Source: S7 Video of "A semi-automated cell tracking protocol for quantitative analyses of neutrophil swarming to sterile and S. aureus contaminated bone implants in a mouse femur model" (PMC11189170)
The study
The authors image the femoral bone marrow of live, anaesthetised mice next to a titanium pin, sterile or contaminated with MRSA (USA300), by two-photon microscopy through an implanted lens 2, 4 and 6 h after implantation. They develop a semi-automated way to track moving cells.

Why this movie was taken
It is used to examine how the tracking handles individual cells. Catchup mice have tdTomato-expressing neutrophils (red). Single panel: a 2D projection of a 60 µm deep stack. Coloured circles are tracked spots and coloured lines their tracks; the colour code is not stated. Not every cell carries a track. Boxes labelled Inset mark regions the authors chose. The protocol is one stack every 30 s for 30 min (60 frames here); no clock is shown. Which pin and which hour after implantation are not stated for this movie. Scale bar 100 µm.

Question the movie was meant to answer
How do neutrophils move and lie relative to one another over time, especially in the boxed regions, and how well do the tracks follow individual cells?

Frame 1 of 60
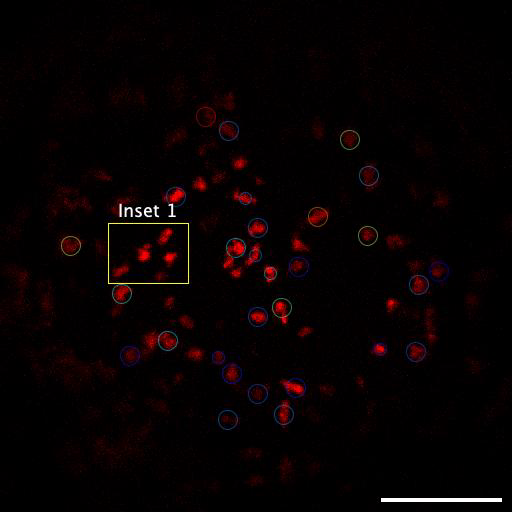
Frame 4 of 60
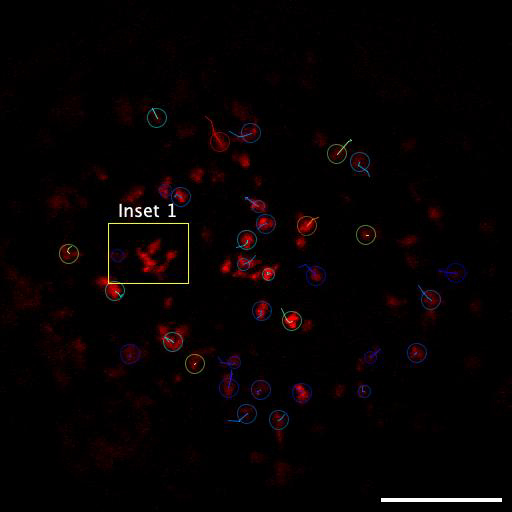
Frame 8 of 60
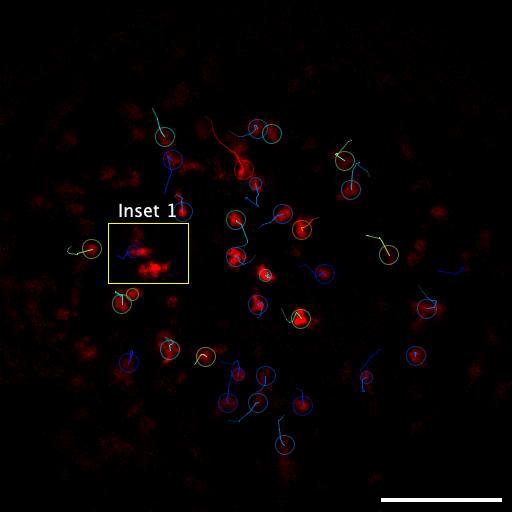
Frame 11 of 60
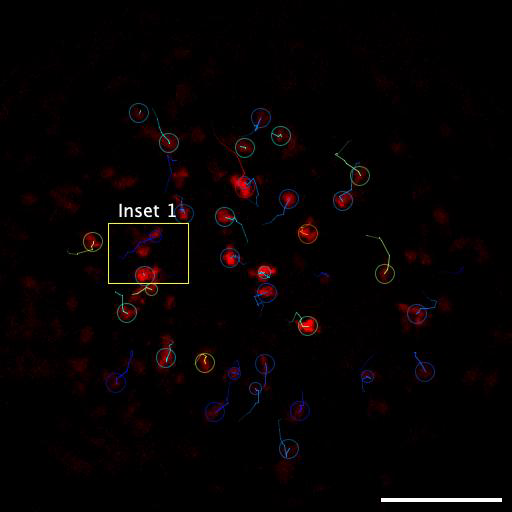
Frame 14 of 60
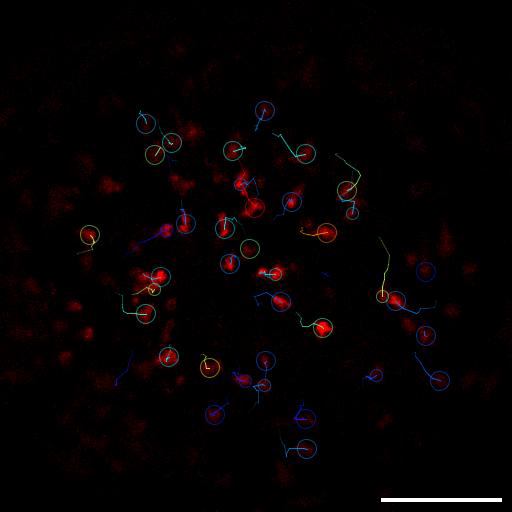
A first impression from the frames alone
The farthest-travelling neutrophils share one net direction over the half hour, although headings over 90 s look mixed. The notes judged headings over 60-120 s and found no common goal. Following tracks by colour across the sheets, the five longest all end well to the right of where they began, by very roughly 70-110 µm. They start at the left edge, lower left, below centre, right of centre and above centre. Rigid drift alone does not explain this: between about frames 17 and 35, two dim cells at the right periphery and one at the bottom hardly move right, while the left and right-of-centre movers advance about 40 µm. The possibilities are a weak long-range bias hidden under random crawling (toward the pin, a vessel or damaged marrow), non-rigid tissue flow, or track swaps that chain several cells into one long path. A slow bias could matter more for recruitment than the brief contacts the notes emphasise. Positions are by-eye estimates and identity through contacts is uncertain.

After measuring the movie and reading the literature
Wandering neutrophils near infected pin share a heading
In one half-hour recording beside an infected bone pin, 58 of 67 tracked neutrophils ended up on the same side, towards the lower right, although each wandered, while the few objects that stayed still near them did not shift; the cause and the goal are unknown.

Neutrophils beside this infected pin (the 4 h infected field of S2) crawl along crooked paths, and over a minute or two their headings look mixed. The first reader suspected a shared net direction, and the pixels agree: 58 of 67 re-detected tracks end within 90 degrees of one mean heading, towards the lower right. The mean step is 0.80 µm right and 0.76 µm down per frame, and alignment grows from 0.26 at 30 s to 0.70 at 15 min, as a weak bias under strong meandering should. The account needs two corrections: the heading is lower right rather than right, and shorter tracks carry it too.

The deciding landmark test, 3D registration to vessels or bone, cannot be run on this projection. What could be tested: swaps do not cause it, since cutting at contacts leaves it unchanged and rotating tracks never reproduces it in 5,000 trials. Rigid drift would carry everything about 45 µm each way; instead 25 of 345 blob tracks stay put, and circled cells within 30 µm of them still move right and down. Long-lag image correlation stays within a few pixels of zero, although that small shift lies in the same direction, so drift may supply 10-15%. Against a clean reading, the dim periphery also shifts at short lag, uncircled movers point more down than right, and the downward part is not significant in the core. Downward motion fades towards the bottom in all seven fields, which hints at edge selection. The rightward part is the more secure.

Cause is untested. Weakly biased crawling is my preferred reading; flow of a loose layer past fixed objects at another depth remains possible. No target appears in the field.

The bias is not shown to be about infection. All three other infected fields share a heading, but so do two of three sterile fields when tested by track; the sterile ones lose significance only after cutting at contacts. Directions differ between fields, and animals may recur.

The paper plots straightness as directionality. Its code computes each track's heading angle, but the paper reports none and does not pool them. Work on infected implants in the ear calls neutrophil movement rapid but aimless, and methods for finding hidden common bias exist. What is left as new is the pooled heading and its comparison with still objects: a modest, unreported instance of a known kind, worth checking in the unsubtracted 3D stacks with vessel or second-harmonic landmarks.

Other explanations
1. Rigid drift or a stabiliser error as the whole cause: under 5%. It predicts about 45 µm each way for everything; still blobs and the long-lag peak contradict that. The test sees drift where there is some (S4, 10 px over 40 frames). The stabiliser uses a slowly updated template, so a partial contribution is possible.
2. Non-rigid flow, e.g. a loose layer at the pin or lens moving past fixed objects at another depth: about 25%. Moving and still objects lie within 30 µm in projection, but depth is unknown.
3. Track swaps: about 3%; cutting changes nothing.
4. Selection at the edge of view, or by the 16 µm displacement filter: about 12% as main cause. The filter has no preferred direction; edge effects are supported for the downward part, not the rightward part.
5. Chance from a few persistent walkers: very unlikely by rotation and Rayleigh tests, which assume independent tracks.
6. Attraction to an infected pin specifically: not supported; 2 of 3 sterile fields also share a heading by track, and no target is visible in this field.

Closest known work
Nearest: PMC11189170 (source, opened): same cells; speed, displacement and straightness; headings computed in code but not reported. New here: the pooled heading and the still-object control.
PMC7593243 (opened, passages): two-photon tracking near sterile or S. aureus-infected implants in mouse ear, day 3. Same: faster, farther movement near infection. Differs: movement described as rapid but aimless, less directed to the implant; other tissue and time.
PMC4334969 (opened, passages): methods to detect global drift and directional bias in two-photon tracks, warning that artefacts must be excluded; T cells in lymph node. It cites directed neutrophil migration in sterile inflammation as already seen.
PMC5735140 (opening of abstract only): the imaging method.
Seven searches (titles and abstracts only) returned no report of a shared heading of marrow neutrophils beside an implant.

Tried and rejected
Rejected claim: that the bias is absent at sterile pins. Rotation after cutting at contacts suggested it, but two of three sterile fields are significant by track, and two sterile cores have a mean shift with CI excluding zero (S1 left down 0.28-1.80; S2 left right 0.34-2.40). Low power is not the excuse: a bias as strong as here would be seen in 22 tracks 99% of the time.
S1 right and S4 left (both infected, 2 h) were compared in case they were one recording processed twice: no match (0.10-0.17 against 1.0 for the positive control).
First circle detector split tracks, replaced. A combined run returned no output, rerun. Median blob step near zero is pixel-locked and was not used as proof of stillness. Border widths as a record of stabiliser shifts: uninformative. Linear velocity fit found no target in the field. Bacterial channel of S4 not tracked.

